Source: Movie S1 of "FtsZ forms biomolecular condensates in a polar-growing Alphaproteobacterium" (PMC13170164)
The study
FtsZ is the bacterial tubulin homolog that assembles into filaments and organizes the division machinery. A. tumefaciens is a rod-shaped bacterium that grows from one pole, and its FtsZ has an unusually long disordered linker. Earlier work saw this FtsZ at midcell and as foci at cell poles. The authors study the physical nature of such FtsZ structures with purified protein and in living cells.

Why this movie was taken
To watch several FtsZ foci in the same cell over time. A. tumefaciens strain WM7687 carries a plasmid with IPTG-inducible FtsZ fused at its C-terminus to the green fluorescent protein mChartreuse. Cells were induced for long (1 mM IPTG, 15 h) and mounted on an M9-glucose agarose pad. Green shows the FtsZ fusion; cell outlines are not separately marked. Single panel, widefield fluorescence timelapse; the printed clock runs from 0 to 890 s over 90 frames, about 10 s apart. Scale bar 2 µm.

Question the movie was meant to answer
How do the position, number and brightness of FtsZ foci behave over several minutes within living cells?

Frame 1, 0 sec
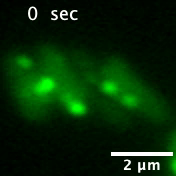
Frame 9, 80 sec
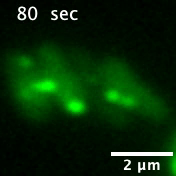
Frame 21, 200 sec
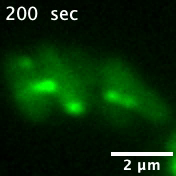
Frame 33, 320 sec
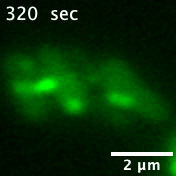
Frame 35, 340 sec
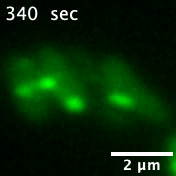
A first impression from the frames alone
Two FtsZ foci approach, stall in contact for minutes, then collapse into one lasting compact body. Seen: the brighter focus moves to its partner by about 80 s. The two sit linked about 0.5 µm apart to about 250 s, form one rod-like body by 320 s, and become a single compact focus by 380 s that persists to 890 s. Known: a free liquid droplet of this size would normally round up quickly after contact, whereas a rigid aggregate would not round up at all. Inference: this is arrested coalescence of a viscoelastic FtsZ body. Filaments, a membrane tether or nucleoid crowding may hold it extended until a yield-like release around 350-360 s. The long stall followed by an abrupt finish is more informative than fusion alone.

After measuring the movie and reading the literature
Two FtsZ spots pause side by side, then merge
In one bacterium two spots of the division protein FtsZ come close, sit about half a micrometre apart for minutes and then become one spot, but no material is detectable between them during the first two minutes of the wait, so this one event does not show a fusion stuck half-way.

What cannot be tested comes first: there is no z-stack, DNA or membrane marker, and one frame every 10 s. Whether the foci touch below the resolution limit, and what holds them, is unknown. The flat pause rests on one pair.

The event is real. In the right-hand cell the brighter FtsZ focus moves to its neighbour within 80 s, the two keep their distance for about four minutes, and between about 330 and 380 s they become one focus that lasts to the end. Separation falls from about 730 to 520 nm, is flat from 80 to 320 s (-0.04 +/- 0.13 nm/s), and elongation then reaches its floor. The product holds 0.85 to 1.09 of the pair's signal by three estimators.

Contact throughout is not shown. Isolated foci are elongated by the imaging. With that shape, the signal midway is -3 counts at 80-190 s, where an added 40 is recovered as 39. At 200-270 s it is 27, inside the range of a left-group pair (12-47), so undecided. It is about 60 from 280 s, partly during a defocus, but persists at 340-350 s. A dip is resolved in 18 of 19 frames from 80 to 260 s, and the product settles nearer the second focus. The joined stage is therefore about 100 s, possibly longer.

The only other merger here, c with d, cuts partly against my reading: it too slows at 610-700 s (-1.57 nm/s), though it is never flat, and then closes at -4.67 nm/s. It is likewise resolved with no positive bridge just before closing. In S2, two close pairs blended for minutes and separated (2 of 2 examined, chosen for that). Nearness need not lead to fusion. S2 is E. coli on water agarose, so it is a related case.

I favour encounter-limited merging (about 50%). Arrested viscoelastic coalescence for the whole wait is not supported but not excluded (15%); subunit hand-over fits the fast exchange in Fig. 6 and stays open, as does a thin filament.

The paper prints this pair as a and b from 0 to 300 s and ab at 350 s in Fig. 4A and reports coalescence in words. I found no fusion kinetics in the text searched, the supplement text or the figures opened. Slow or blocked merging is known for other condensates. Novelty is low.

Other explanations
1. Arrested viscoelastic coalescence with yield-like release (first reader). For: plateau then faster finish (1 of 2 mergers flat, c-d slowing too); bridge ~60 at 280-360 s. Against: no bridge at 80-190 s; close S2 pairs part again. ~0.15 for the whole pause. A shorter slow-fusion stage of ~100 s from ~280 s is compatible with the data and with the main reading.
2. Dissolution of a with regrowth of b. For: product nearer b; brightness rank swaps between 100 and 200 s; FRAP half-life 5.8 s, 80% mobile in five cells. Against: signal between the foci at 340-350 s. ~0.15.
3. A filament between the foci shortening. For: foci become filaments in S3. Against: no signal between foci at 80-190 s. ~0.1.
4. Rotation into the optical axis or focus change. For: defocus at 280-320 s. Against: product stays single 510 s; focus recovers before the last step. ~0.06.
5. Foci in two cells: outlines put both on or beside a cell border, but material cannot cross two envelopes and overlap would need two stationary foci to align. ~0.04.

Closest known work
Nearest: PMC13170164 (source, opened): the same pair and the same merger, printed; what is left is only the measured distance, the absent bridge at 80-190 s and the partings in S2. PMC8613291 (opened, passages): simulated nucleoli, two-droplet state metastable behind a chromatin barrier; same idea, different system. PMC11788481 (opened, passages): simulated kinetic arrest of sticker-spacer condensates; no FtsZ. PMC8811844 (opened, passages): arrested coalescence of FUS condensates in vitro, released by warming; joined bodies, not shown here. PMC8514506 (opened, passages): droplet fusion times of ~30 ms to ~1.8 s at R = 3 µm in vitro. PMC10307791 (abstract only): PomY condensates and FtsZ in Myxococcus.

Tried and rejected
My first draft said c-d had no plateau; a direct test showed a slow stage at 610-700 s, so that claim was narrowed. A free-width round two-Gaussian fit gave a bridge of ~56 counts through 80-270 s; it vanished at 80-190 s with the measured focus shape, so the bridge result depends on that shape. Two-Gaussian separations after ~350 s (a-b) and bridge values once c-d is near or under 400 nm are degenerate and not used; c-d bridge values at 670-680 s sit at or near the fit limit. S2 fitted tracks are noisy, so S2 rests on images and dip ratios. A single exponential fits elongation from 80 s worse than a sigmoid (SSE 328,000 vs 100,000). Clipping does not affect the right pair (maximum 251); part of the left group, including product cd, is clipped.

